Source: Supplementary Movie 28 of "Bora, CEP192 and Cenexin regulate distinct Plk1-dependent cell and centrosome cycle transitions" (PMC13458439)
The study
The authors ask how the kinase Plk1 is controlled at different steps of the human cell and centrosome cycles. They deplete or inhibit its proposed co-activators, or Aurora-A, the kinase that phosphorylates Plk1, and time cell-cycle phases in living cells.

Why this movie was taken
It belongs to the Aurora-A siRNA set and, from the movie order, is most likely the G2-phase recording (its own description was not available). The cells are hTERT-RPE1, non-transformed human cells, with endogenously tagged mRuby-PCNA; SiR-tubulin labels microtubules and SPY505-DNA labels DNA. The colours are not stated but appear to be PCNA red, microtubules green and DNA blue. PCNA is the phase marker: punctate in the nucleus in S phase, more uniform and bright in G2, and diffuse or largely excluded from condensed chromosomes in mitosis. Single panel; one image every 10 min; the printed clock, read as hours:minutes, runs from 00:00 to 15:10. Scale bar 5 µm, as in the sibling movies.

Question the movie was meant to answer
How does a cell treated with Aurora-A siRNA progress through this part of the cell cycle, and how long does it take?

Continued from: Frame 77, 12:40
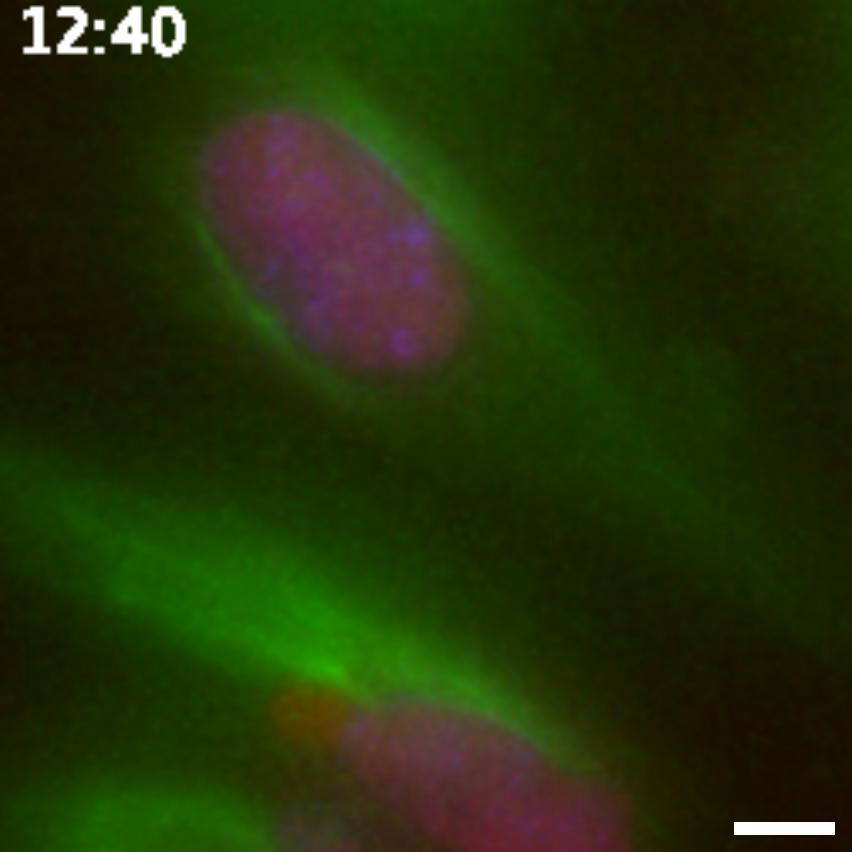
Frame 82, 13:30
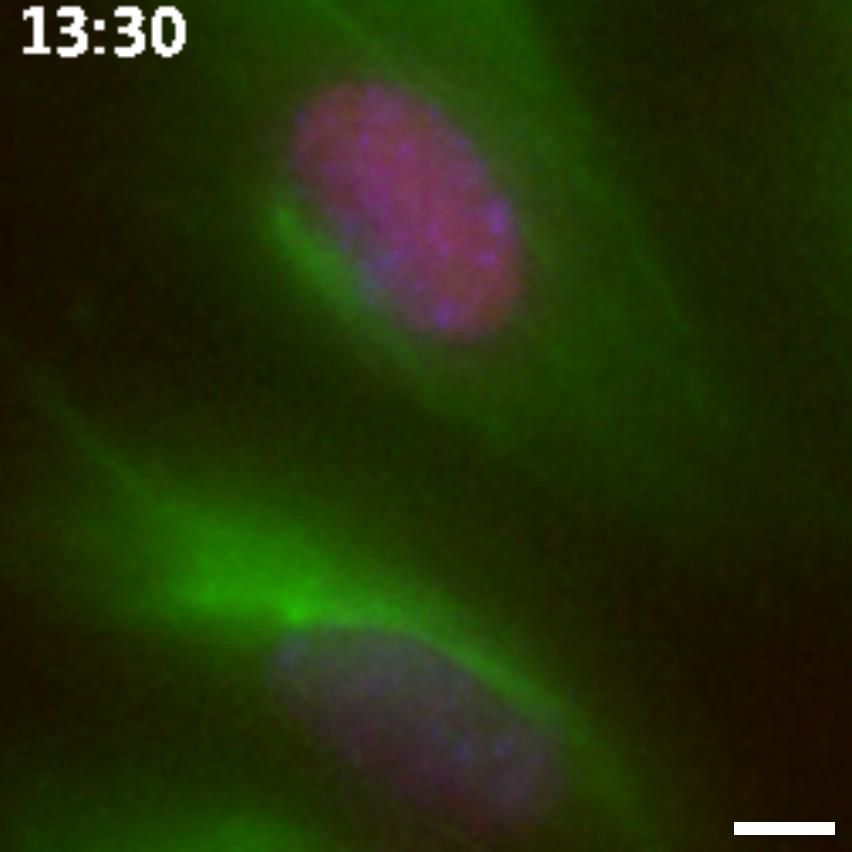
The cell is still not visibly entering mitosis, now about 12 h to 12 h 20 min after its last PCNA trace. PCNA stays nuclear and diffuse, with no prophase threads. The nuclear profile, already shrinking slightly before 12:40, loses roughly another tenth, and PCNA brightens while its total nuclear signal stays level. The nucleus is probably less flattened, as happens when a cell loosens before division, but migration, tilt or focus could do the same.

The nucleus shifts about 4 µm and turns slightly. Its leading-flank microtubule band fades by 13:30, while a dense patch builds on the trailing flank, and a broad, fainter array fills the cytoplasm ahead. This fits repolarisation. At 13:10 the patch lies about 6 µm from the smaller focus over the nucleus, which is then lost. The two could be separated centrosomes, but neither forms a clear aster.

The neighbour's nucleus probably ruptures between 12:40 and 12:50. Its PCNA falls by about half, and an adjacent PCNA-rich, DNA-poor bleb disappears, while its DNA stays equally bright and uncondensed. A faint PCNA haze spreads through its cytoplasm at the same time. An overlapping cell leaving would have taken DNA with it, and mitosis would have condensed the chromatin. Loss of a soluble nuclear protein into the cytoplasm is how interphase rupture is recognised in other human cells (PMC8657813).

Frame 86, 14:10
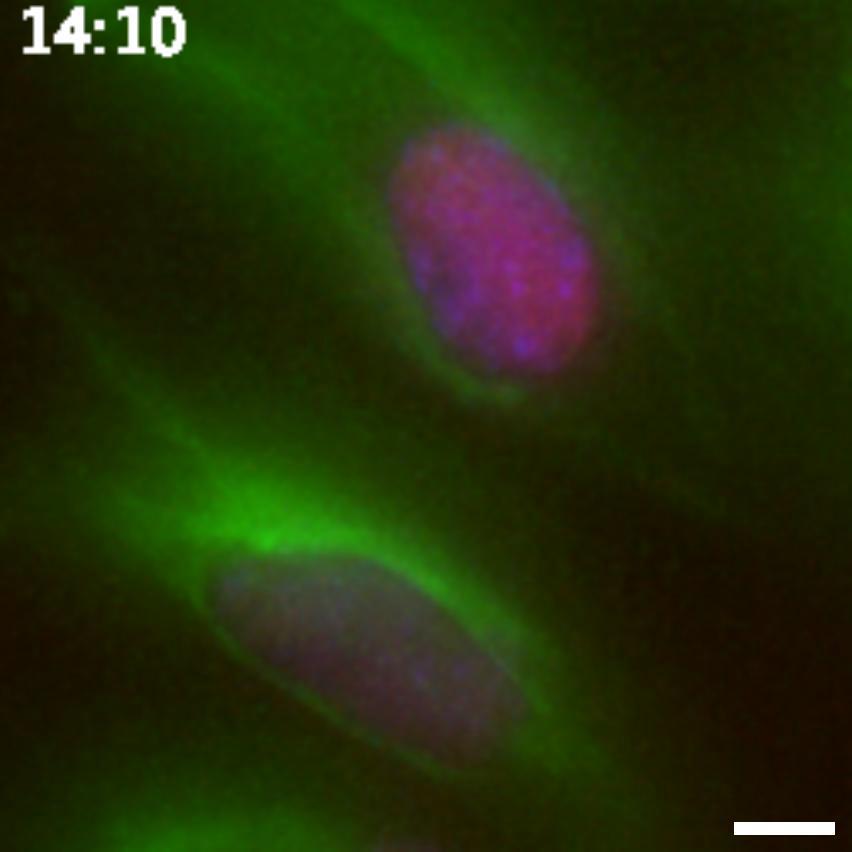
The cell may be approaching mitosis but has not visibly entered, about 12 h 40 min to 13 h after its last PCNA trace. Its nucleus becomes somewhat more compact, and between 13:50 and 14:10 PCNA and the DNA-dense spots grow brighter. The neighbour's nucleus does not brighten, so a general illumination change is unlikely. The nucleus is probably thickening as the cell loosens or contracts, though height or focus could contribute. PCNA remains nuclear and no chromosome threads are clear, so the envelope is probably intact.

The nucleus jumps about 3.5 µm between 13:50 and 14:00, while the neighbour's moves steadily the opposite way, ruling out simple drift. At the jump, the broad array ahead fades and bundles behind the nucleus strengthen, perhaps as the front retracts. The trailing microtubule patch stretches into a streak by 13:50, then largely disperses, leaving a thin cup at the leading nuclear pole. It was therefore less likely centrosomal than I suggested. No paired asters appear.

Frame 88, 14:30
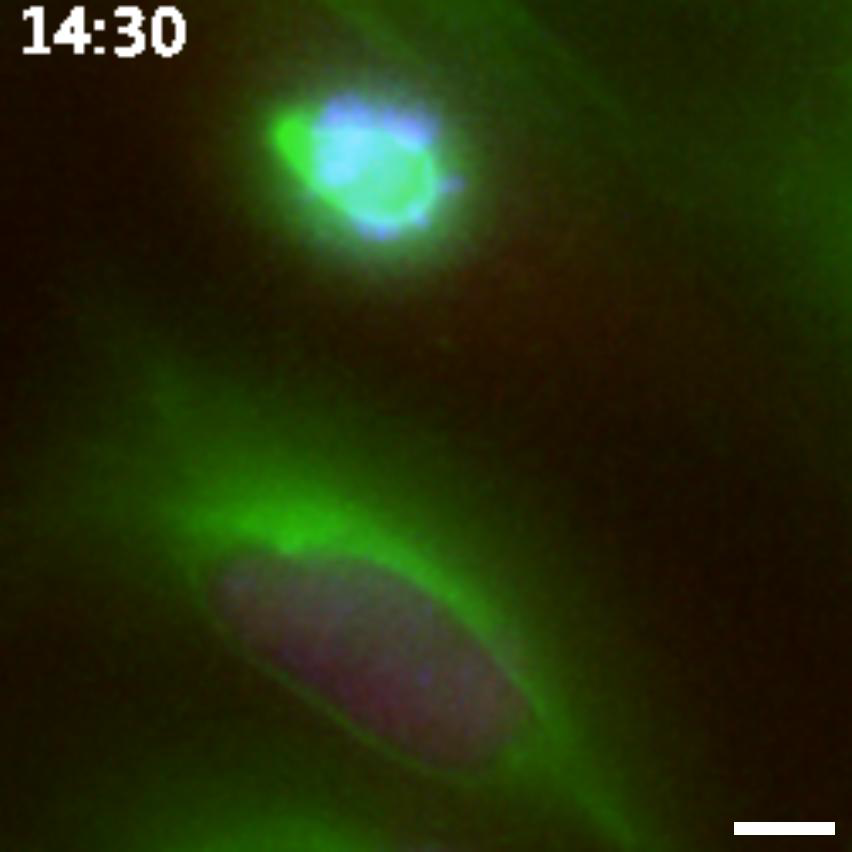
The cell has finally entered mitosis, so its long wait was a delayed G2 and not the permanent p53–p21 exit I had kept open. At 14:20 the DNA gathers into many more dense clumps while PCNA stays nuclear, which fits prophase. A small microtubule focus also appears over one end of the nucleus, probably a maturing centrosome; no partner is resolved. The nucleus has meanwhile sprung back about 6 µm, reversing the jump seen at 14:00, and its profile widens by several per cent. The cell is probably losing grip on the substrate and contracting as it starts to round.

By 14:30 PCNA has dispersed into a faint cytoplasmic haze, the interphase array is gone, and compact, bright chromosomes surround a dense microtubule mass. The nuclear envelope has therefore broken down, about 12 h 50 min to 13 h 20 min after the last PCNA trace. Cyclin B–Cdk1 feedback makes this switch abrupt once its threshold is crossed, perhaps through residual Aurora-A or slower Plk1 activation.

The spindle has one clear pole, and the chromosomes form an uneven ring around its broader end, as in prometaphase. A bipolar spindle tilted toward the viewer would look like this, but it could also be abnormal because Aurora-A supports spindle assembly.

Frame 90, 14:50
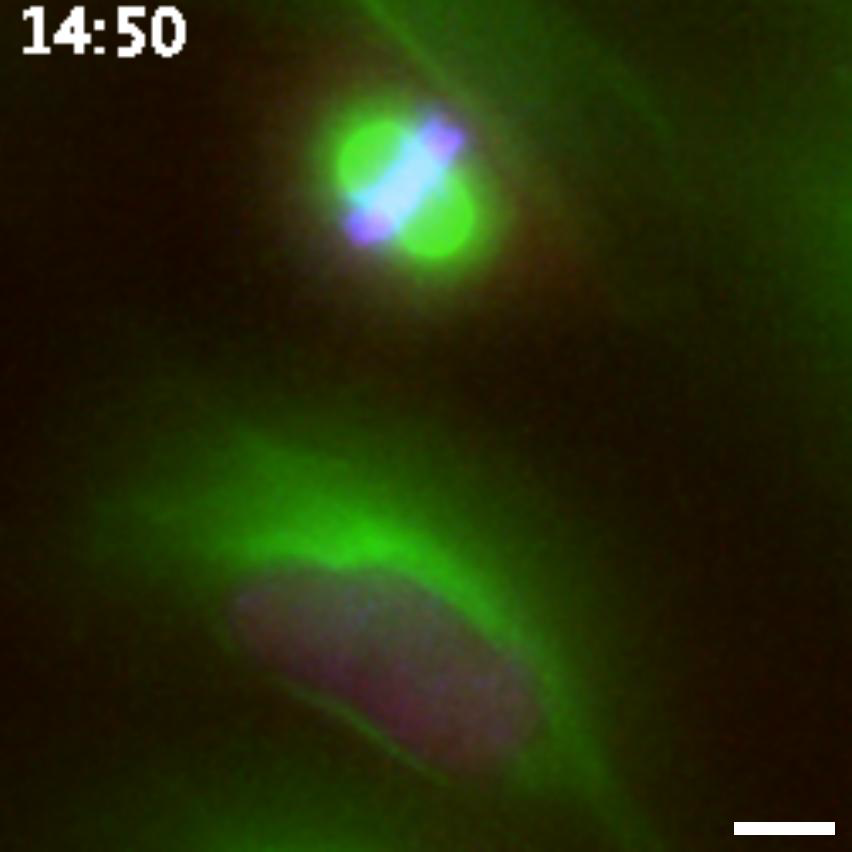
The cell builds a bipolar spindle and aligns its chromosomes within about 20 to 30 min of envelope breakdown. At 14:40 two microtubule-dense half-spindles flank a broad, uneven chromosome band, and by 14:50 that band has narrowed into a straight plate across the spindle's middle, as in metaphase. Kinetochores have probably captured microtubules from both poles, with motors and microtubule turnover drawing chromosomes to the equator. The single pole at 14:30 was therefore a passing stage or a tilted view, not a lasting monopolar defect.

This quick congression contrasts with the roughly 13 h G2. Residual Aurora-A may suffice for the spindle but activate Plk1 only slowly in G2, or other pathways may compensate. Aurora-A loss often shortens spindles in other work, and this one spans only about 9 µm, but tilt and the lack of a control leave that open.

The plate remains single, so anaphase has not begun; the spindle checkpoint may still be restraining APC/C–Cdc20, though attachment cannot be judged here.

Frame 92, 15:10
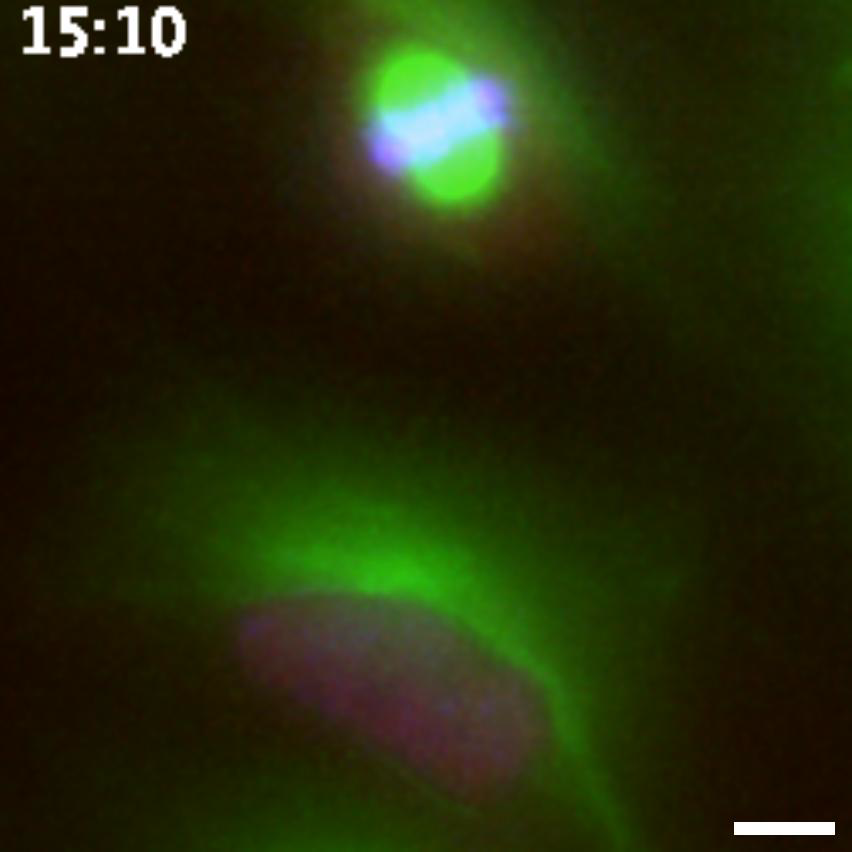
The cell is holding in metaphase, keeping its bipolar spindle and single chromosome plate for at least 20 min without visible anaphase. The plate broadens a little and looks less even at 15:10, but no DNA-free gap opens, so tilt or chromosome oscillation is more likely than sister separation. Envelope breakdown was roughly 40–50 min ago, somewhat longer than many unperturbed RPE1 cells take to reach anaphase in other work. A few unattached kinetochores may still sustain the checkpoint, perhaps because Aurora-A is low.

The spindle rotates about 20–25° and keeps its length of about 8–9 µm. Cortical dynein pulling on astral microtubules could turn it, though whole-cell rotation is possible. It also shifts about 3 µm after 15:00, while the neighbour's nucleus moves the other way, so simple drift cannot explain it.

The recording ends here, so mitotic duration remains unknown. Its main measurement is a roughly 13 h G2. In the same study's siControl G2 recording, one cell reaches mitosis roughly 3–4 h after its last PCNA foci. The contrast fits slow mitotic commitment after Aurora-A siRNA, but single cells cannot prove it.

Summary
Proliferating cells must finish copying DNA, then activate cyclin B–Cdk1 to divide. Aurora-A helps by activating Plk1, which relieves Cdk1 inhibition. This RPE1 cell begins in late S phase, with PCNA in a few large foci. Most fade by 00:50, and the last trace, at probable heterochromatin, goes by about 01:10–01:30, marking entry into G2.

For about 13 h the cell keeps diffuse nuclear PCNA, uncondensed DNA and an interphase microtubule array, while its nucleus moves and turns, probably as the cell migrates. The nuclear profile slowly enlarges until about 10:00, then shrinks by about a quarter between roughly 12:00 and 14:10. Chromatin condenses and a microtubule focus appears at 14:20. By 14:30 PCNA has dispersed, so the nuclear envelope has broken down. Microtubules then reorganise into a spindle with one clear pole (14:30), which becomes bipolar by 14:40 and holds a metaphase plate by 14:50. The plate remains at 15:10, without visible anaphase.

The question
The movie answers partly. This cell completes S phase, waits in G2 for about 12 h 50 min to 13 h 20 min, and does enter mitosis. The frames at 00:50–01:30 set the start, and 14:20–14:30 the end. Counting from the fading of most foci instead gives up to about 13 h 50 min. The cell in the same study's siControl G2 recording takes roughly 3–4 h, so a delay after Aurora-A siRNA is likely, but not a permanent block. Cause is not shown: each condition is one cell here, with no depletion measurement or Plk1 readout, and DNA damage or light stress could also prolong G2. Mitotic duration is not answered.

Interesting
1. The cell waits before prophase and then builds a bipolar, aligned spindle within 20–30 min. Its chromatin texture hardly changes until 14:20. Direct Plk1 inhibition in other work instead holds cells, including RPE1, in a prophase-like state with progressively condensing chromosomes (PMC11962124). Residual Aurora-A may suffice for spindle assembly but not timely entry, or other pathways may compensate. The contrast is clear, though wide-field resolution may hide early condensation. Single-cell Aurora-A quantification, a Plk1 activity sensor and graded degradation would test it.

2. The nucleus compacts over roughly the last 2 h before envelope breakdown, jumps about 3.5 µm at 14:00, and springs back about 6 µm at 14:20 as its profile widens slightly. Total nuclear PCNA changes little during the compaction, so its brightening fits a thicker nucleus. Plk1-inhibited HeLa cells make partial rounding attempts 1–2 h before breakdown and can reattach (PMC11962124); this cell may do something similar. My confidence is moderate for the compaction and low for its cause. Confocal volume imaging with a cortex marker and a cyclin B1–Cdk1 sensor would help.

3. The neighbour's nucleus probably ruptures between 12:40 and 12:50. Nuclear PCNA halves and a PCNA-rich, DNA-poor bleb vanishes, while DNA is unchanged and a faint PCNA haze fills its cytoplasm. Nuclear PCNA then climbs steadily to about four-fifths of its former level by 15:10, as expected from resealing and re-import. Confidence is moderate to high. An NLS reporter with cGAS or BAF would confirm it.

